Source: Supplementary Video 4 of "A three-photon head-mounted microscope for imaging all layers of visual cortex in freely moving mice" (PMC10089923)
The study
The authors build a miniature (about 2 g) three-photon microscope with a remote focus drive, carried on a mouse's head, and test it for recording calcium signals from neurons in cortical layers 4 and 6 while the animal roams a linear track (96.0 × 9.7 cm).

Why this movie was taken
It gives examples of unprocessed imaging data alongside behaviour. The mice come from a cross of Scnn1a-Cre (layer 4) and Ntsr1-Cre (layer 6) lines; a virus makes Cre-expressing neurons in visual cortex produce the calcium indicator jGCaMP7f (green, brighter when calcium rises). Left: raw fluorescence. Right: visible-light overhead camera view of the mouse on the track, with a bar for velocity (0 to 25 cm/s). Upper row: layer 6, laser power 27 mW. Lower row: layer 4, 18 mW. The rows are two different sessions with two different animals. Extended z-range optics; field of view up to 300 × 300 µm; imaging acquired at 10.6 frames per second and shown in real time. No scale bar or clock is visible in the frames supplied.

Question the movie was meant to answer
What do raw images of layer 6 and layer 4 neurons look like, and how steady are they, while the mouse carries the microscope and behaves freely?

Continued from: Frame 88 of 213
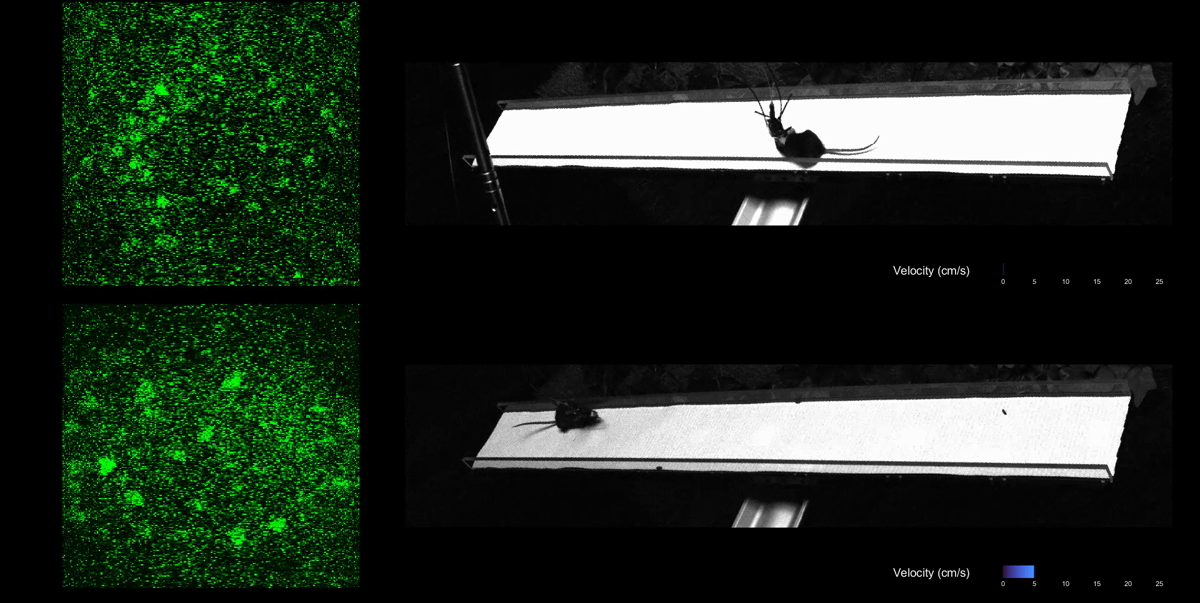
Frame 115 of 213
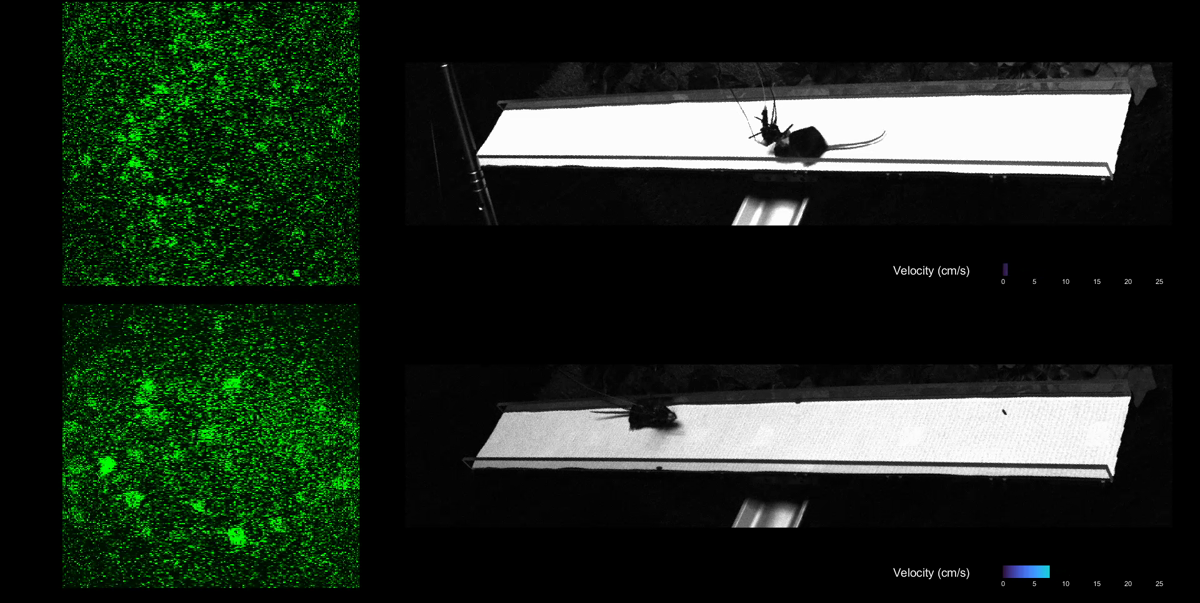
The layer 4 mouse walks slowly while its neurons keep differing from one another. Over about 2.5 s it advances roughly 11 cm, at 2–13 cm/s, with a brief dip or turn of its head near the end. The lower-left cell brightens further and reaches a plateau, which fits sustained spiking, although its signal nears the ceiling of the display. The lower-right cell rises by about a quarter in the last half second or so, while its neighbour just to the right does not change. The upper-left cell is also brighter. With positions preserved, these separate rises favour cell-specific calcium, and changing visual input is a plausible driver.

The layer 6 mouse stands at 0 cm/s for most of the interval, and its cells go different ways without any movement to shift the tissue. The upper cluster cell stays bright and then eases, a lower cluster cell keeps brightening, and several others fade at their own times, as expected of individual bursts starting and ending. Near the end the mouse reaches about 6 cm/s while shifting its head from the far edge toward the track's direction. The average dims only slightly then, and one cluster cell brightens, so this small movement imposes no uniform change.

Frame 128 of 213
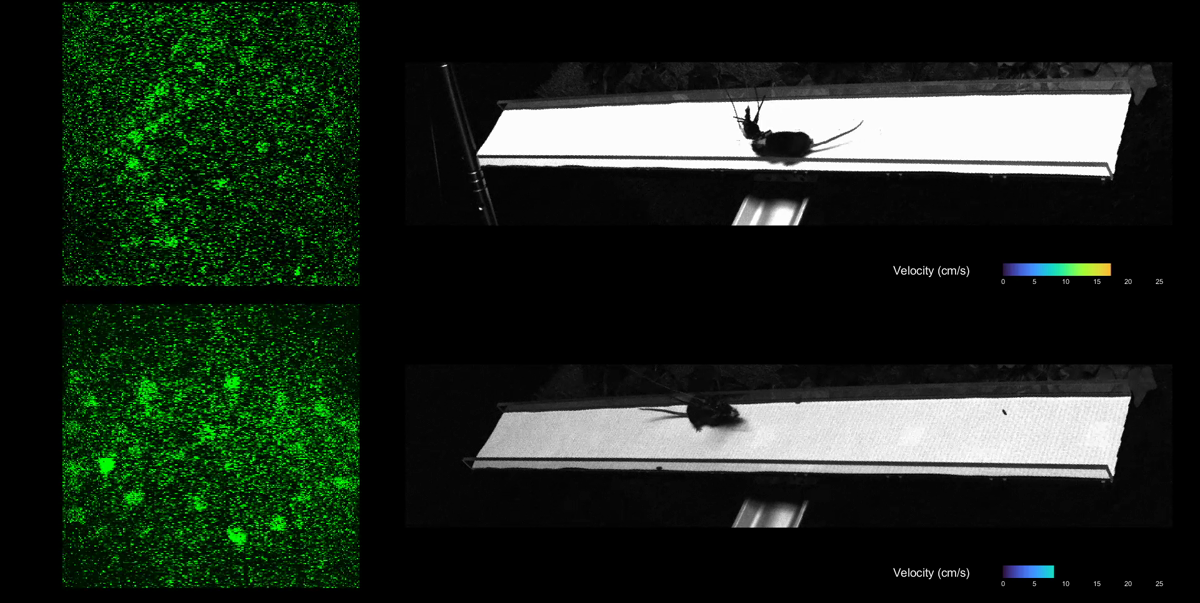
The layer 6 mouse sets off again after only about half a second of standing. Its head first swings back toward the far edge, reading up to 7 cm/s, and the animal then stands at 0–2. In the last 0.4 s its speed leaps to about 15–18 cm/s, as its rounded body stretches and moves forward a few centimetres. The left cluster and the cells below it stay in place through this launch, so the brain again slips little sideways. They show no shared brightening, and jGCaMP7f has had little time to report an effect of locomotion onset. The cell right of the middle has nearly doubled, but its rise began with the head swing, before the launch; changing visual input or internal state could drive it.

The layer 4 mouse keeps walking at about 5–11 cm/s. The lower-right cell holds its new plateau, and its right-hand neighbour stays steady. The lower-left cell and the cell above the middle remain bright, and a cell near the upper part of the left margin begins to brighten late. Steady walking therefore brings no uniform rise across these neurons.

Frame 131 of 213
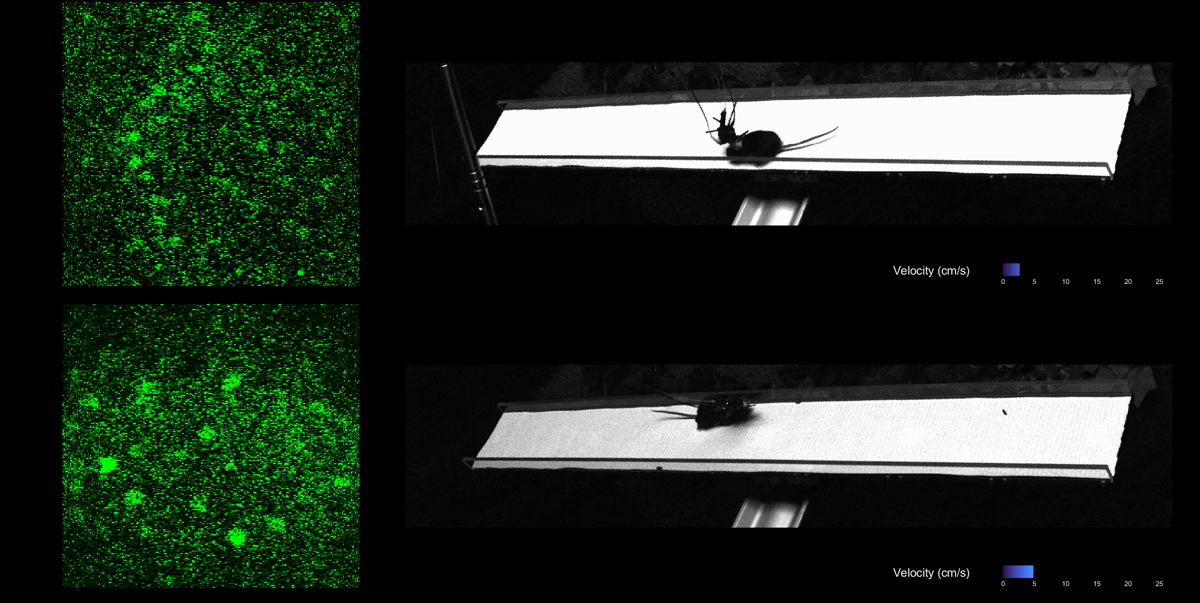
The layer 6 mouse brakes almost at once, so the launch in the last note was another short step rather than a sustained walk. Over about 0.3 s its speed falls from 17 to 12 and then about 3 cm/s, while its stretched body rounds up as the hindquarters close in behind a head still turned toward the far edge. The left cluster stays recognisable in place through this braking, again suggesting little sideways brain slip. It shows no shared brightening, although a response to so brief a step could be hidden by photon noise.

The layer 4 mouse creeps on, easing from about 8 to 5 cm/s. Its lower-left cell, lower-right cell and cell above the middle stay bright and in register, and no cell changes beyond flicker. Cells that were active during the faster walking therefore keep their signal as it slows, as expected if their drive is not tied closely to speed, although 0.3 s allows little decay.

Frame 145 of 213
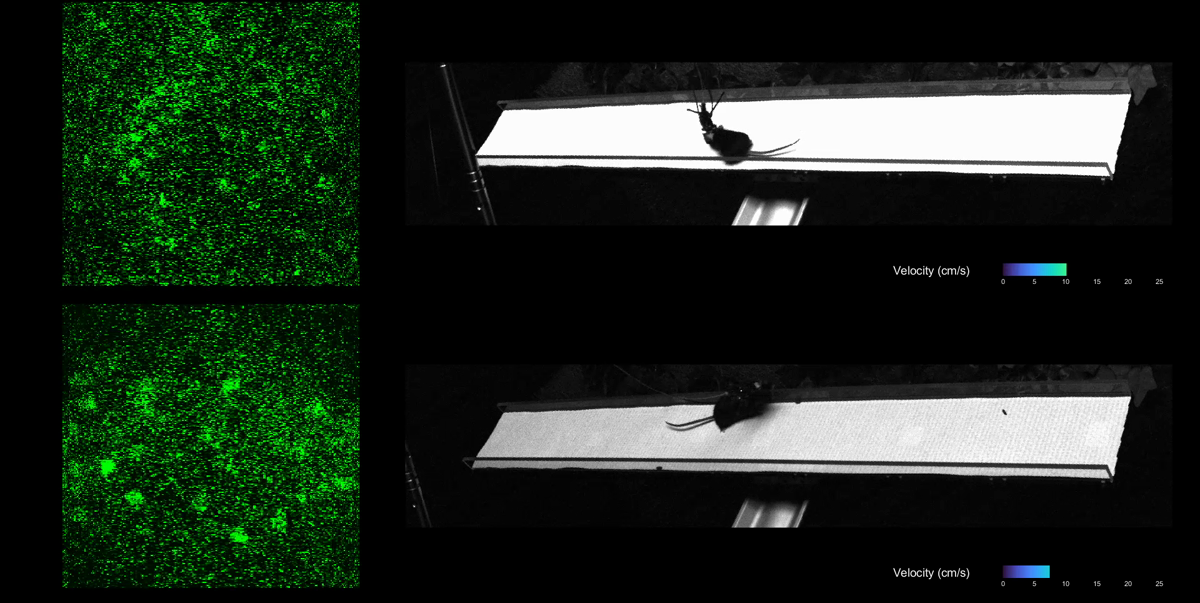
The layer 4 mouse slows and turns its forebody toward the far wall, while its neurons keep changing separately rather than rising or falling together. Over about 1.3 s its speed fluctuates between roughly 1 and 7–8 cm/s with little travel. The lower-left cell stays bright, but the lower-right cell and the cell above the middle decline, as expected if their spiking wanes. Two cells toward the right edge begin to brighten near the end, once the head reaches over the wall, and the cell near the left margin stays raised. The right-hand neighbour of the lower-right cell is unchanged. The new view could recruit the right-edge cells, but internal state or slight tilt remains possible.

The layer 6 mouse pauses near 0–2 cm/s and then makes another halting advance of a few centimetres, reading up to 14, then about 1 and 10 cm/s, with its head still toward the far edge. Its left cluster keeps its place without shared brightening. The upper cluster cell that lit up during the long pause continues to fade, which started before these steps.

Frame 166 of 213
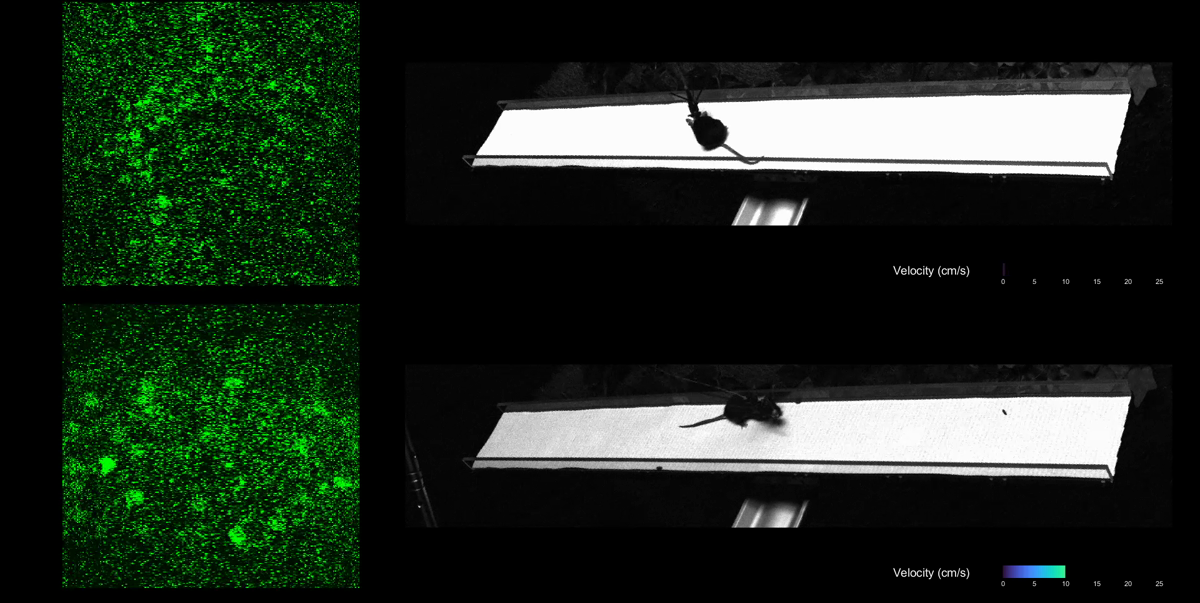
A group of layer 4 cells toward the right edge becomes and stays brighter while its owner looks over the far wall, and remains so as the mouse brings its head back to face along the track. Over about 2 s its speed dips to 1–2 cm/s, then climbs to about 10 as it edges forward. The right-edge cells end about a third or more above their level before the lean, while the cell above the middle declines a little and the lower-left cell stays bright. The lower-right pair shows no rise. The altered view or the leaning posture may have recruited the right-edge cells, but their persistence after the head returns argues against a response locked to one view, and a small tilt could contribute to changes grouped on one side.

The layer 6 mouse makes a last quick step, near 15 cm/s, then slows in stages to nearly 0, its head still toward the far edge. Once it stands, a cell at the upper right nearly doubles within about half a second, and two cells below the left cluster also rise. The cluster itself does not brighten, so steadier tissue alone is a poor explanation and individual calcium rises are likelier.

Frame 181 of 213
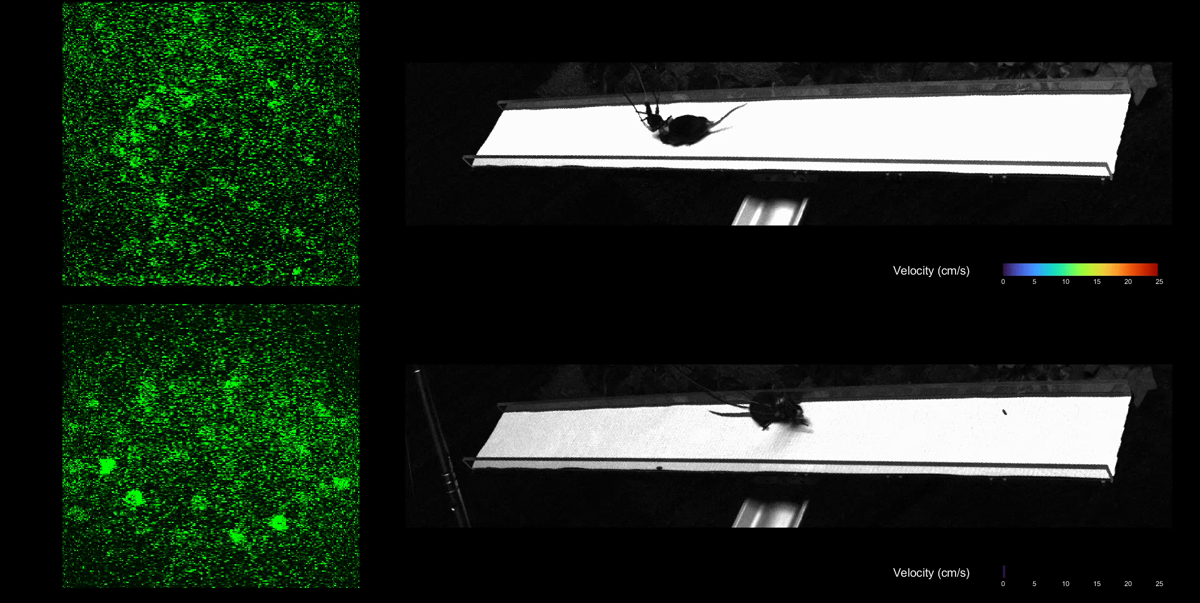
One layer 4 neuron gives a clear calcium rise just as its owner comes to rest. That mouse peaks near 13 cm/s, drops to about 1 within 0.3 s, and after a brief further shift stays at 2 or less. The cell just right of the lower-right one brightens steeply as it slows, gaining over half within about half a second, and becomes one of the brightest in the field. The lower-right cell beside it declines slightly, and the second of the two lower-left cells starts to brighten near the end. Opposite changes in close neighbours, all in place while the animal stands, favour spiking in this one cell over axial motion. Stopping, or the view held on stopping, could be the trigger; its drive did not require continued travel.

The layer 6 mouse stands, then swings its hindquarters into line with the track, takes a step at about 11 cm/s and pushes off to the top of the 25 cm/s scale. Its cells respond unequally. Two toward the top of the field roughly double as movement starts, while the upper-right cell and those below the left cluster, raised during the pause, begin to dim. Any locomotion response to the final push is too recent to show.

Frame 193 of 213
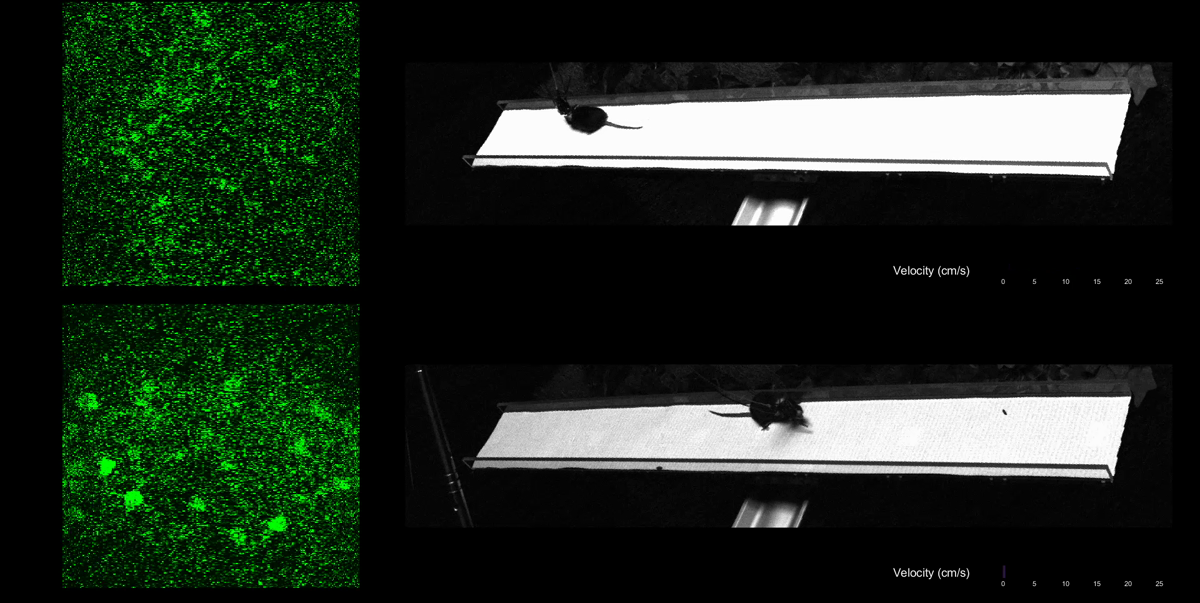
The layer 6 mouse turns its launch into one of its fastest advances so far, travelling roughly 14 cm in about 1.1 s. Its speed falls from the top of the scale to about 13 cm/s, rises again to near 21, then drops to 10–11 as it veers to the far wall with its head turned toward it. The final reading is 0, but its body is still advancing just before, so this is either an abrupt stop or a tracking lapse. Most of its neurons dim during this advance, by roughly 15% on average compared with the preceding pause, including those that had brightened before it, and all stay in place. Ending bursts, lower firing during locomotion or a lasting focus shift would each look like this; a widespread rise with running is not seen.

The layer 4 mouse rests at 0–1 cm/s. The second of its lower-left cells climbs to become one of the brightest, and the cell near the upper left margin brightens by more than half; both are probably calcium rises. Averaged over the interval, thin processes show around that lower-left cell, as expected when calcium fills its proximal dendrites as well as its body. The cell just right of the lower-right one remains bright, and the lower-right cell hardly changes. Such divergence during stillness again favours cell-specific firing.

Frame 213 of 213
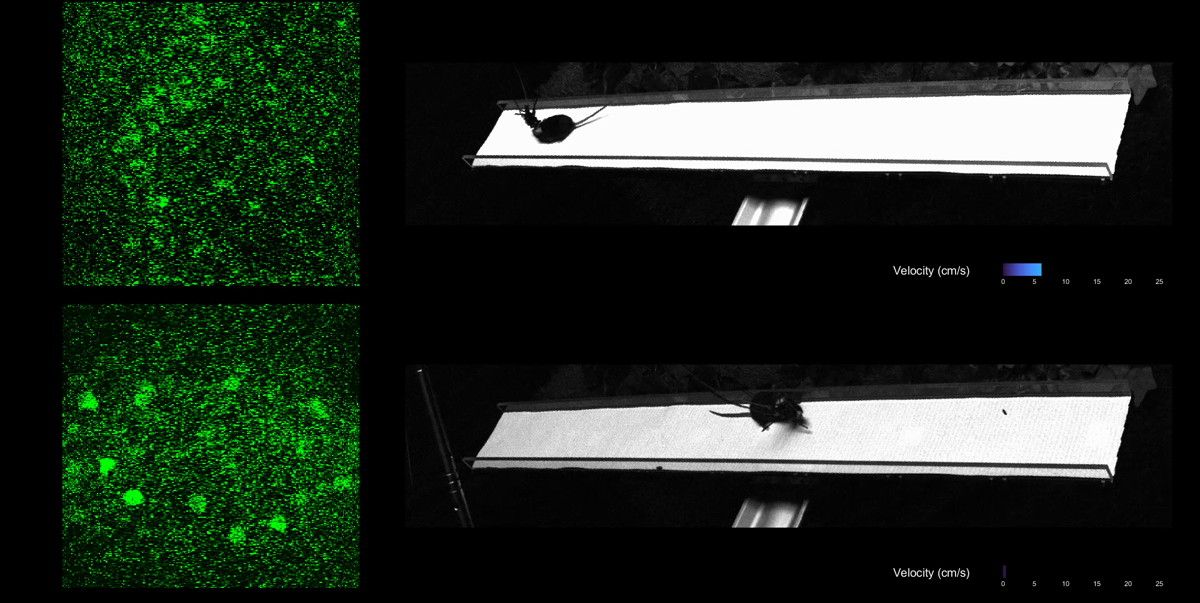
Four layer 4 neurons hold high calcium signals while their owner rests at 0–1 cm/s. Both lower-left cells and the cell just right of the lower-right one stay near their plateaus for the whole 1.9 s, and the cell near the upper left margin keeps brightening. The two lower-left cells are close to the ceiling of the display, so further rises in them could be hidden. The cell above the middle, the first to light up, is now about half as bright above its surroundings as at its peak, and the lower-right cell is unchanged. With an indicator that fades by half in about 0.3 s, such plateaus fit continued spiking, perhaps maintained by a fixed view, although high indicator content may add to them.

The layer 6 mouse really did stop, because its body moves only about a centimetre as its head swings away from the far wall and back. It then creeps forward at up to about 10 cm/s, some 5 cm in all. Its cells remain dim as a group after the fast advance, but two of them brighten late.

Across the movie, neurons in both layers stay within about one pixel of their positions, roughly 1 µm if the field is 300 µm wide. Individual calcium changes are likely in both layers; the shared dimming of layer 6 with movement has no settled cause.

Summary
Spiking opens voltage-gated calcium channels, and the calcium entering brightens jGCaMP7f, which dims as calcium is cleared. This probably reports visual, behavioural-state and local-circuit drive in layer 4 and corticothalamic layer 6 neurons. The layer 6 mouse turned from about 1.5 s, walked roughly 24 cm at up to 20 cm/s from 3 to 4.2 s and braked. It then advanced in halting steps, stood from about 6.3 to 10 s, made another fast advance at about 17–18 s and ended near the opposite end of the track. Its neurons dimmed as a group by roughly 15% around the two fastest advances, with no shared brightening, and single cells lit up mostly around pauses and turns, strongest at about 7–8 s. The layer 4 mouse stayed near one end until about 6 s, turned, walked slowly to mid-track and rested from about 16 s. Its neurons lit up one after another: the cell above the middle at about 2.2 s, one lower-left cell at 8 s, the lower-right cell at 10 s, right-edge cells at 13–14 s, the neighbour of the lower-right cell at 16 s, then the second lower-left cell and one near the upper left margin from about 17 s. The last three were still bright at the end.

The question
Raw single frames show scattered cell bodies against photon noise, dimmer in layer 6. Sideways stability is good in both layers: the image stays within about one pixel of its average position in every frame, during walking as well as rest, or roughly 1 µm if the field is 300 µm wide. This assumes the frames were not aligned before display, as the description 'unprocessed' implies. Averaging about ten frames brings out many layer 6 cells and, around the brightest layer 4 cells, thin processes. Individual cells change brightness independently of close neighbours in both layers, which favours calcium over motion. Axial stability is unresolved, because the shared layer 6 dimming could include a focus change. The brightest layer 4 cells reach the display ceiling, and the layers cannot be compared fairly because animal, speed and laser power all differ.

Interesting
1. Layer 4 cells were recruited in sequence and several kept their signal for 4 s or more, far longer than the indicator's half-decay of about 0.3 s (PMC10060165). This suggests sustained firing, driven by a held view, place on the track or internal state, with high indicator content adding to it. Confidence in separate calcium changes is moderate to high, and in the driver low. Tracking gaze and repeating the same path in light and darkness would test it.

2. Close layer 4 neighbours near the lower right followed opposite courses: one brightened at about 10 s while the other was at its dimmest, and the other rose at 16 s after the first had declined. They may have different visual tuning or compete through local inhibition. Confidence in the divergence is moderate to high, and in the mechanism low. A calcium-insensitive red label would exclude tilt; tuning maps and interneuron silencing would test the mechanism.

3. Layer 6 brightness fell with movement, and its match to speed was strongest about 0.5–1 s later. An instantaneous focus shift with each stride would not be expected to lag, so slower causes such as reduced firing followed by calcium decay, a lasting posture-linked shift, or increased blood absorption deserve equal weight. Confidence in the pattern is moderate with so few bouts, and in the cause low. A red reference label with fast z-stacks during movement would separate them.

